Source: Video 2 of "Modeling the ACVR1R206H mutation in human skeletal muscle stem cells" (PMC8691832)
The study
The authors ask how the ACVR1 R206H mutation, which causes fibrodysplasia ossificans progressiva (FOP, a disease of bone forming in soft tissue such as muscle) and over-activates BMP signalling, affects human muscle stem cells. They use primary muscle stem cells from donors and induced pluripotent stem cells (iPSCs) from controls and patients, differentiated toward skeletal muscle without transgenes over about 50 days.

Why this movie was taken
It is part of the basic check of the differentiation protocol. It shows a living culture from the FOP patient iPSC line F1-1 (ACVR1 R206H); a companion movie shows the control line 1323-2. Single panel, greyscale transmitted light (appears to be phase contrast), with no fluorescent marker. No clock, scale bar or label is visible in the frames supplied. The day of culture, frame interval and playback speed are not stated for this movie; many frames are repeats (about 56 distinct of 133).

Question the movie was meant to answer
How do the differentiated cells from this FOP line look and behave in the living culture, and is there any movement?

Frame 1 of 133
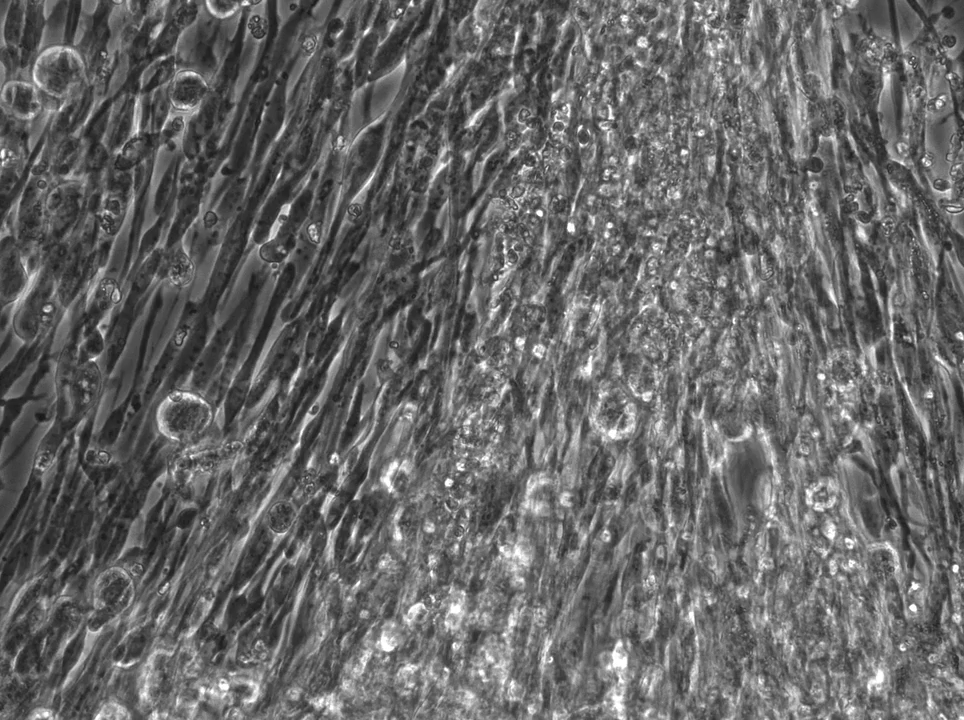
This culture is human skeletal muscle grown from an FOP patient's iPSCs. In such transgene-free protocols, cells pass through a mesoderm-like stage to PAX7-type progenitors and myoblasts, which align, fuse into multinucleated myotubes and build sarcomeres. A mature myotube twitches when depolarisation releases calcium from its sarcoplasmic reticulum and myosin pulls on actin; cultured myotubes often do this without stimulation. Here every cell carries the line's ACVR1 R206H receptor, a BMP type I receptor that signals too readily through SMAD1/5 and, in other work, also responds to activin A. Because BMP signalling can hold back myogenic differentiation, it is worth asking whether these cells still form muscle-like tissue that moves.

The culture already looks well advanced: long, phase-dark, spindle- to strap-shaped cells lie nearly parallel, with narrow gaps between them, as expected of myoblasts and myotubes that have aligned. Nuclei and striations cannot be resolved, so fusion and sarcomeres remain probable rather than shown. Beside this thinner sheet the cells pile into a dense, multilayered band, which probably mixes muscle with other cell types. Large refractile spheres and granular round bodies sit among the fibres, probably rounded, swollen or dying cells. A single frame cannot show whether anything contracts.

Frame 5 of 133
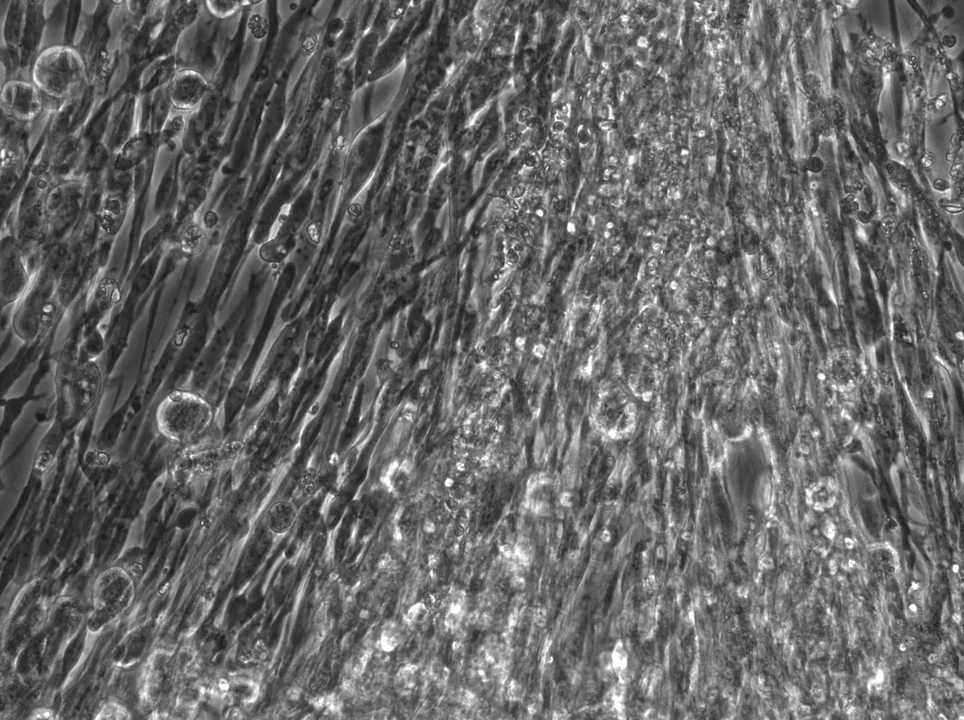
Part of this muscle layer now moves locally. A granular round body, attached to or part of the aligned strands, shifts by slightly more than its own diameter along their long axis, and the gaps around it are reshaped. Cells only a body-width or two away, including a small dark round cell and the large spheres, stay almost in place, so neither stage drift nor medium flow explains the shift. Strands in line with the body but behind it move slightly the opposite way, so tissue parts at the place the body left.

Shortening of one myotube, or a small mechanically linked group, could do this: calcium release would let myosin pull actin along the fibre, dragging attached cells toward the shortening end. The slight movement away behind it suggests that a connection under tension may also have given way, with both sides recoiling. The sheet as a whole does not contract together; only a strand at the near edge of the dense band also makes a small shift. I cannot yet separate active shortening from recoil, because the frame interval is unknown; a twitch should relax and bring the body back.

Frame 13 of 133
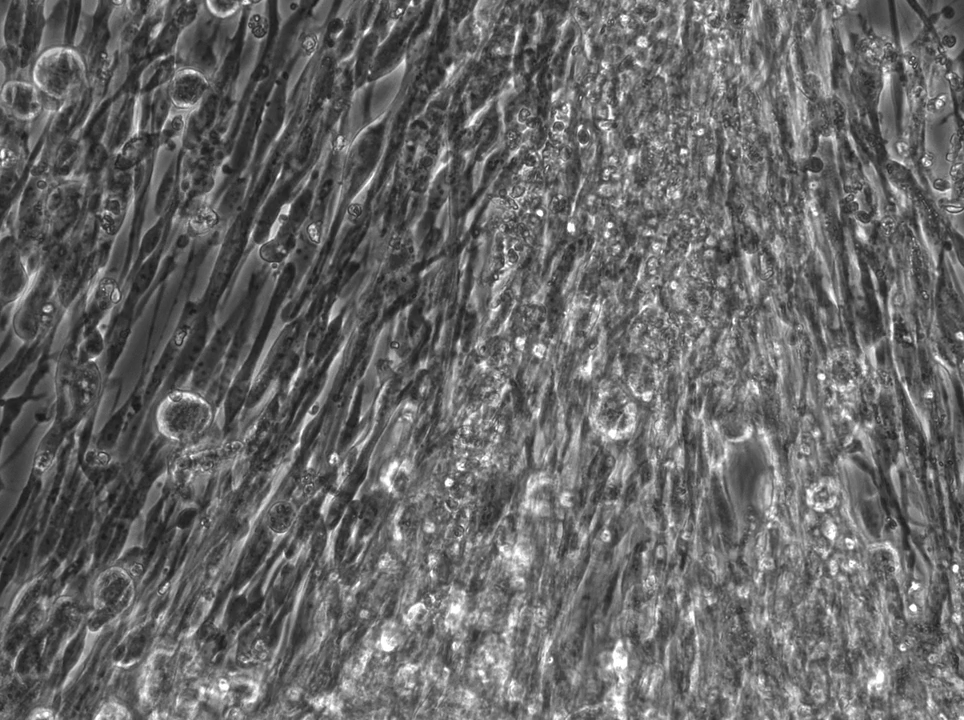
The active strand keeps drawing its contents along the fibre axis toward the large refractile sphere, but more slowly than at first. The granular body travels most of its diameter, and passes over the place where the small dark round cell sits. Between body and sphere the strand becomes lumpier, with dark rounded contents bunched together. On the far side the adjoining cells thin or separate, and a second dark round cell comes into view just behind the body and travels with it.

Bunching ahead and separation behind suggest that the strand is shortening between body and sphere, actively or by elastic recoil after losing its hold at the other end. Immediate neighbours hold still, so the force stays local, probably because anchored cells absorb the strain. Elsewhere, tissue on the far flank of the dense band slides back by a small amount, as if a pull that began earlier were easing. The original strand shows no relaxation, so a twitch remains unproven there.

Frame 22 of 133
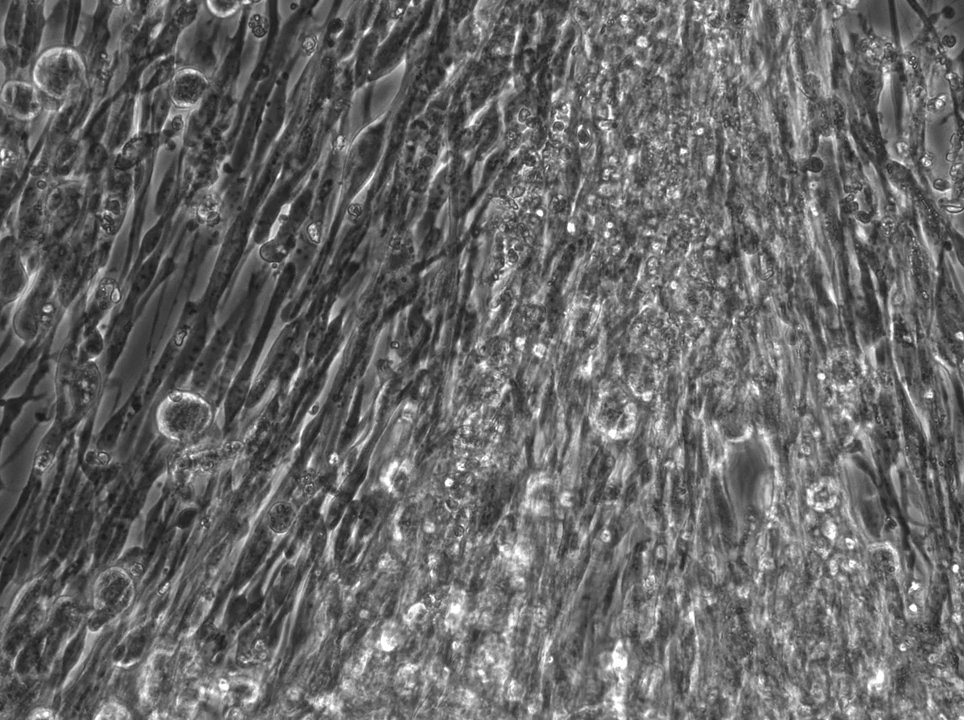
The active strand keeps drawing its contents toward the refractile sphere, now in smaller, steady steps. The granular body advances by a little under half its diameter along the fibre axis. The second dark round cell, just behind it, follows by a similar distance, so the two are mechanically coupled, probably by attachment to the same fibre or a shared membrane or matrix. The first dark round cell stays fixed and begins to reappear as the body passes over it. Ahead of them, the strand's rounded dark contents lose their separate outlines and look more granular, consistent with further crowding, though a change in focal height could contribute.

The body does not reverse, so the strand has not lengthened again at this end. The movement could be sustained, slow shortening, or recoil slowed by the drag of attached cells. Its gradual slowing fits either, and the unknown frame interval prevents a choice. Closely apposed neighbours remain fixed, so the force still does not spread visibly through the sheet.

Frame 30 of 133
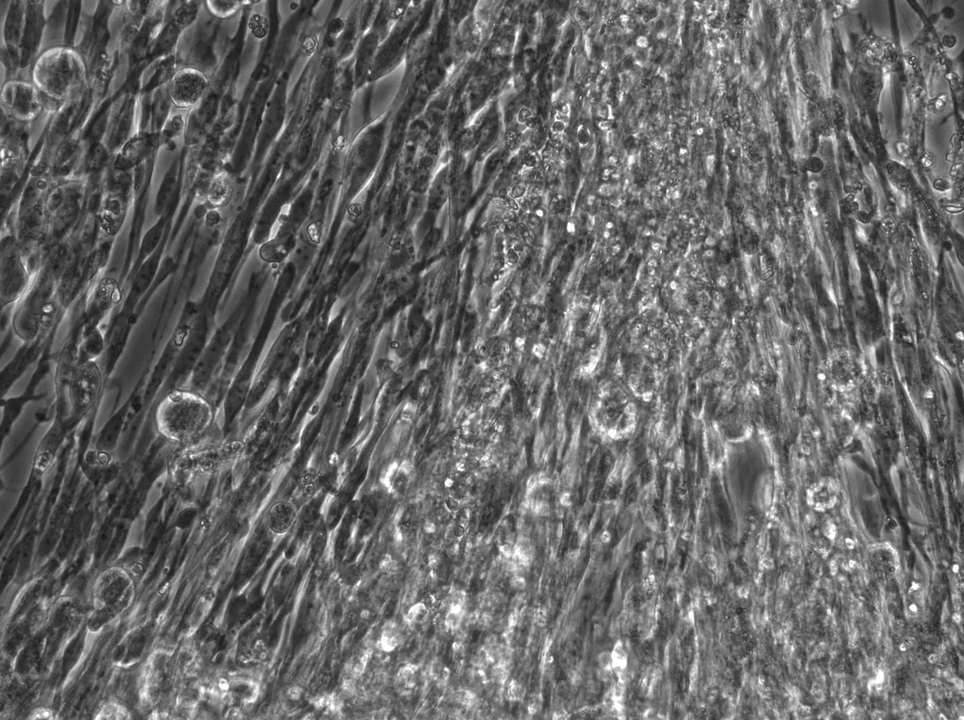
The active strand makes a fresh, faster pull. The granular body first advances by about a fifth of its diameter, then by about two fifths in the next exposure, in the same direction as before, and the dark contents ahead bunch together again. Speeding up after a steady decline argues against simple fading recoil. Another calcium release, recruitment of a further segment, or sudden failure of a remaining attachment would each fit.

The second dark round cell follows close behind, so its coupling to the body holds. The body has now cleared the first dark round cell, which stays where it was and was never part of the moving group. The neighbouring strands and the sphere stay anchored. Within the dense multilayered band, a separate strand-shaped region also moves slightly. Its parts go in opposite directions along the fibre axis, and one end has already come back by the close of this interval. That brief out-and-back suggests a buried contractile fibre, acting independently of the original strand.

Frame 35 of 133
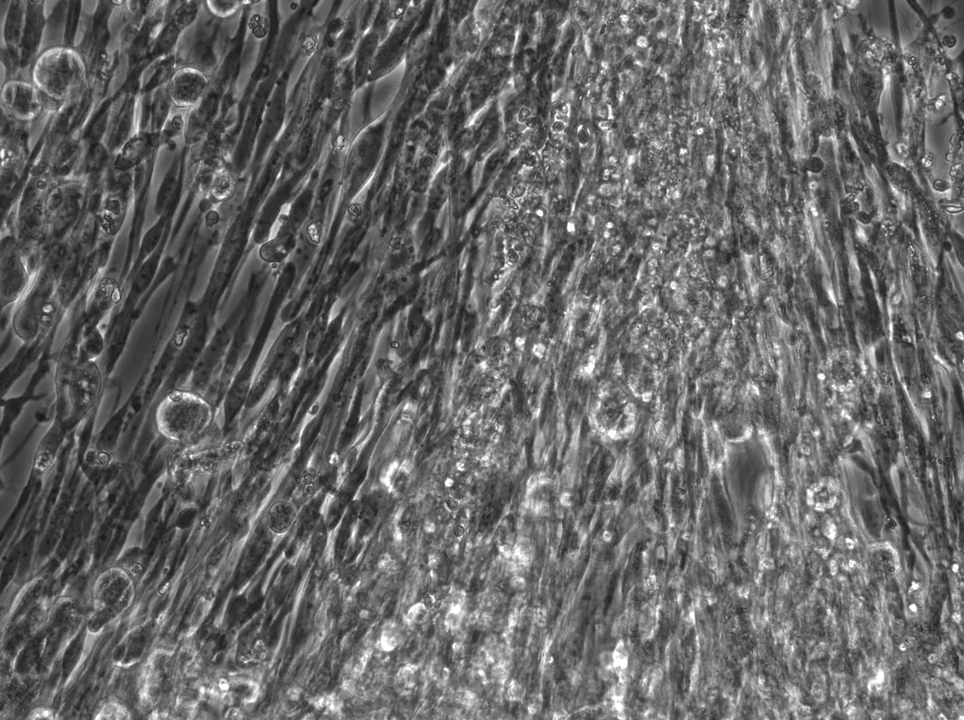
A long strand on the far side of the dense band now contracts, and it gives the clearest evidence so far of muscle-like shortening. Its two visible parts move toward each other along the fibre axis, shortening the stretch between them by roughly 4% within one exposure. Movement of both ends inward is what sarcomere shortening between anchored ends should produce, and neither drift nor rolling of loose cells would do it. Part of the dense band beside it also shifts slightly again, so activity is not confined to one place.

The original strand keeps drawing its contents toward the refractile sphere: the granular body advances by about a quarter of its diameter. The rounded dark contents ahead of it shift further and crowd below the sphere, so the pull probably arises near the sphere or beyond it. The body also regains a crisp round outline, probably because it slowed or lifted slightly as tension changed. The second dark round cell still trails close behind the body, while the first stays put. The original strand shows no relaxation.

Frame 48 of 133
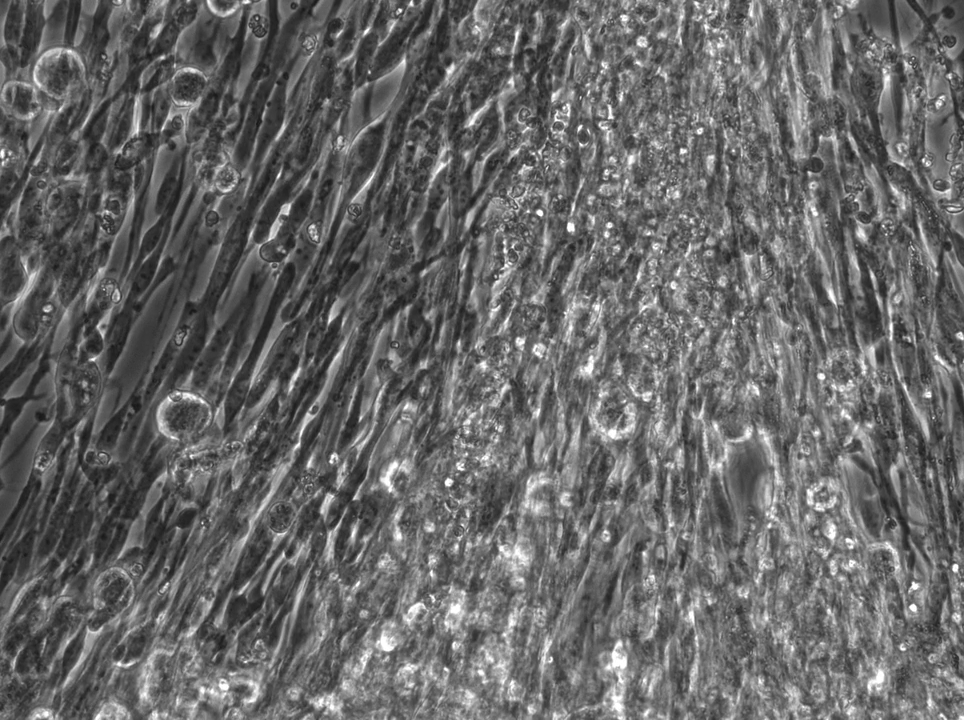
The original strand finishes shortening and comes to a standstill, while the far-side strand stays contracted. The granular body advances by about a quarter of its diameter, mostly early, and each step is smaller than the last. Beside it, previously dark, lumpy contents become a second rounded, granular, bright-edged mass, and darker material ahead lies closer to the refractile sphere. The thickening suggests material piling up as the strand shortens, although membrane blebbing in a dying cell could look similar.

The body has now moved about three and a half diameters in one direction, mostly with falling speed, so a myotube that has lost an anchor and is retracting against drag fits well. A slow, sustained sarcomere contraction remains possible. The second dark round cell has come along with the body, while the gap between them and the fixed dark cell widens. The far-side strand shortens slightly more, then begins to ease, so it holds tension over several exposures. The small movement within the dense band fades back.

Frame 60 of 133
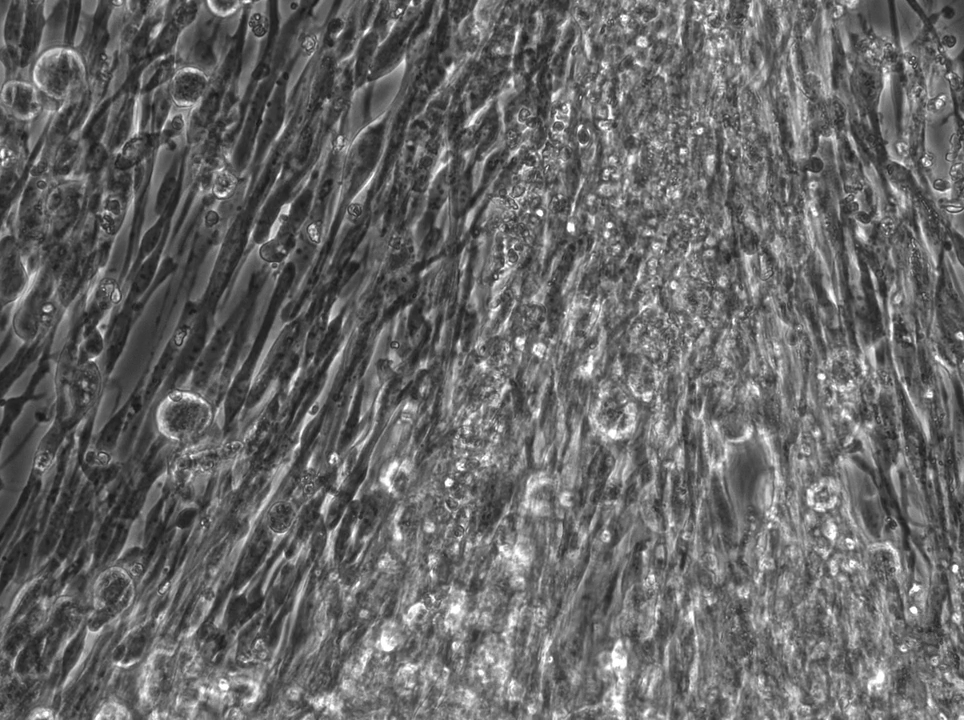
The far-side strand relaxes completely, closing a full contract-and-relax cycle. Its two parts stay drawn together at first, then move apart toward their positions before the contraction, as calcium removal and stretched anchors would allow. A cycle with both ends moving in, then out, makes spontaneous myotube contraction in this culture likely.

The original strand holds its shortened state, then gives back a little length, the first hint of relaxation there. The granular body stays still, then moves about a sixth of its diameter away from the refractile sphere, against its earlier travel. The second bright-edged mass becomes less distinct, as if the crowded segment were loosening. Falling tension, with stretched attachments recoiling, would fit; slipping of the contents or a change in focal height could look similar. The reversal weakens pure one-way retraction but does not rule it out, because most of the earlier displacement remains. The fixed dark round cell does not move.

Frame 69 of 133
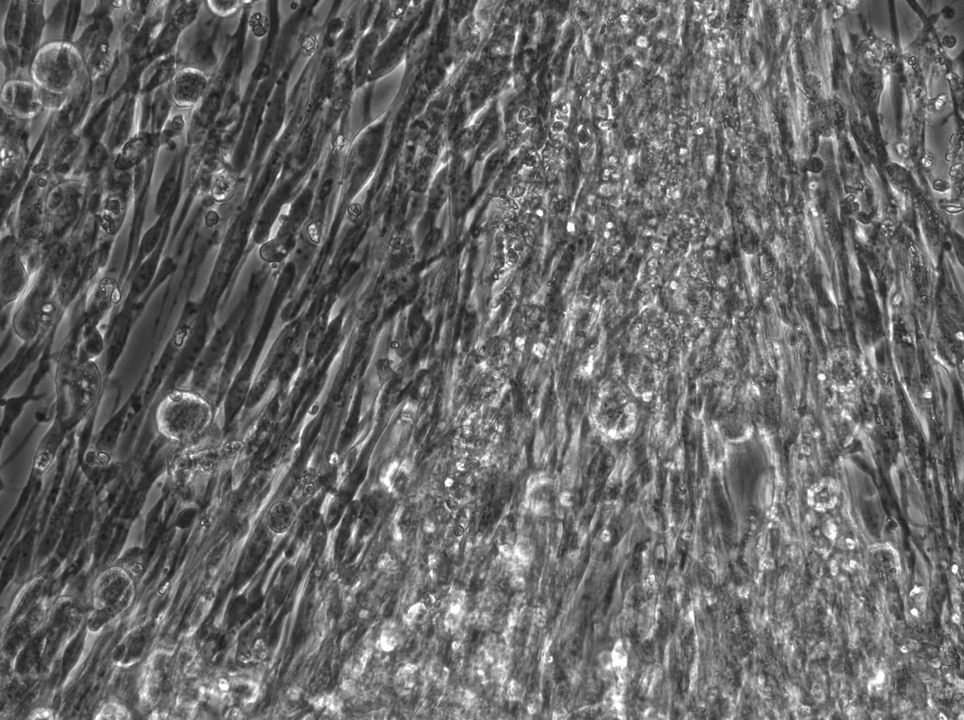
Two separate parts of the culture contract late in this interval. Beside the aligned sheet's far margin, the largest sphere shifts by about a tenth of its diameter along the fibre axis, exposing a rounded outline beneath it. A small granular body beside it and the strands below it move the same way. Because the underlying strands move too, a pull through the tissue explains this better than rolling or swelling of the sphere. In the same exposure the far-side strand draws its two parts together again, its second contraction.

These sites lie on opposite sides of the dense band. A shared start within one exposure could be chance, and one coincidence does not show that they are electrically linked. The original strand does not join them. Its granular body creeps about an eighth of its diameter further from the refractile sphere, and the bright-edged mass beside it keeps fading into darker, looser contents. Such slow give, with most of the displacement still in place, does not resemble twitch recovery.

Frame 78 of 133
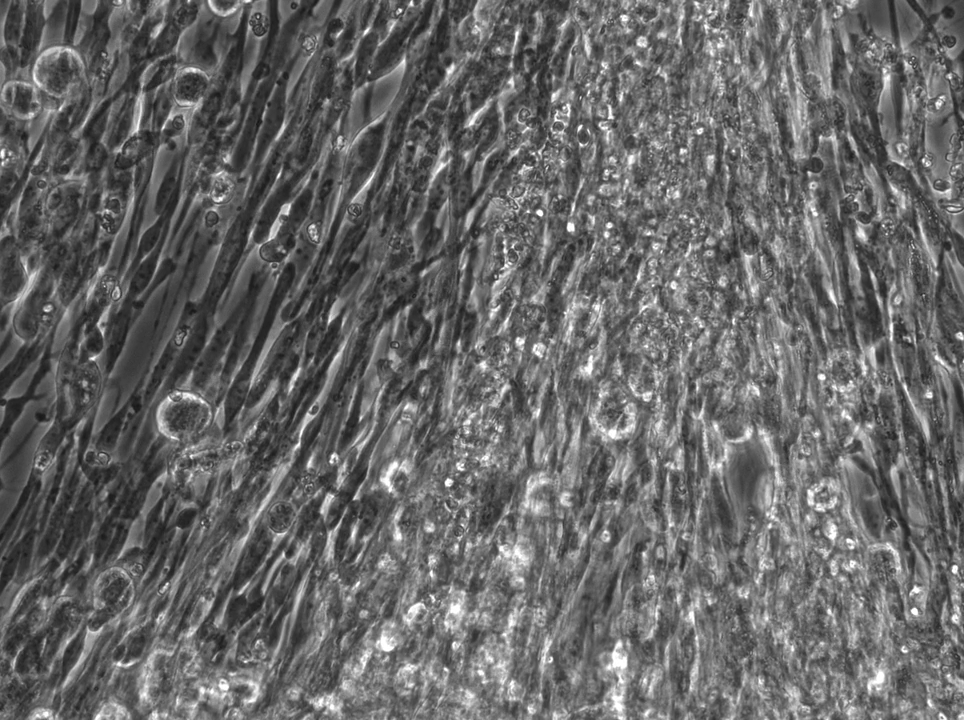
Brief contractions now appear and reverse at several places, so the layer behaves like a set of independently active myotubes. The largest sphere and the small granular body beside it move most of the way back in the first exposure and again cover much of the rounded outline beneath. The far-side strand stays shortened a little longer, then relaxes. Meanwhile a strip along the far flank of the dense band, and a strand at its near edge, shift by small amounts and largely return within one exposure, as a quick twitch would.

At the end, the strand between the sphere site and the original strand moves along its length toward the upper sphere of the original strand's pair of landmarks, its first clear activity. Its neighbour, the original strand, does not follow: the granular body shifts only about a tenth of its diameter further back, and the fixed dark cell stays put. Different timing in strands lying side by side suggests separate excitation and weak mechanical coupling. Calcium is not seen, so the trigger remains inferred.

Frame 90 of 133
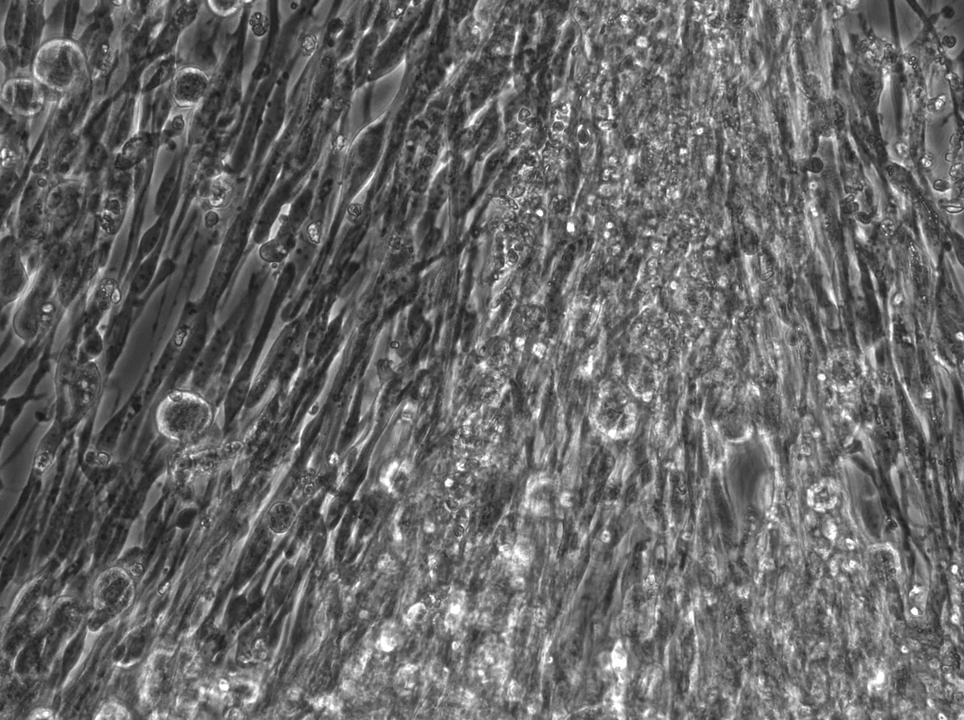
The sphere site and the far-side strand both become active again, so repeated contraction and relaxation is now the best reading at each. After little change early on, the largest sphere shifts along the fibre axis in the direction that previously uncovered the outline beneath it, by roughly an eighth of its diameter, in two successive steps. The strands below move the same way. In the first of those steps the far-side strand shortens for the third time and then stays short. This is the second time the two sites have started within one exposure of each other. Chance remains possible, since no signal linking them is visible.

The strand beside the original one gives back most of its earlier movement, completing one out-and-back cycle. The original strand loses only a little more of its shortening. Its granular body moves back by less than a fifth of its diameter and loses its bright, crisp edge, perhaps because it flattened or tilted as tension eased, while the fixed dark round cell holds still.

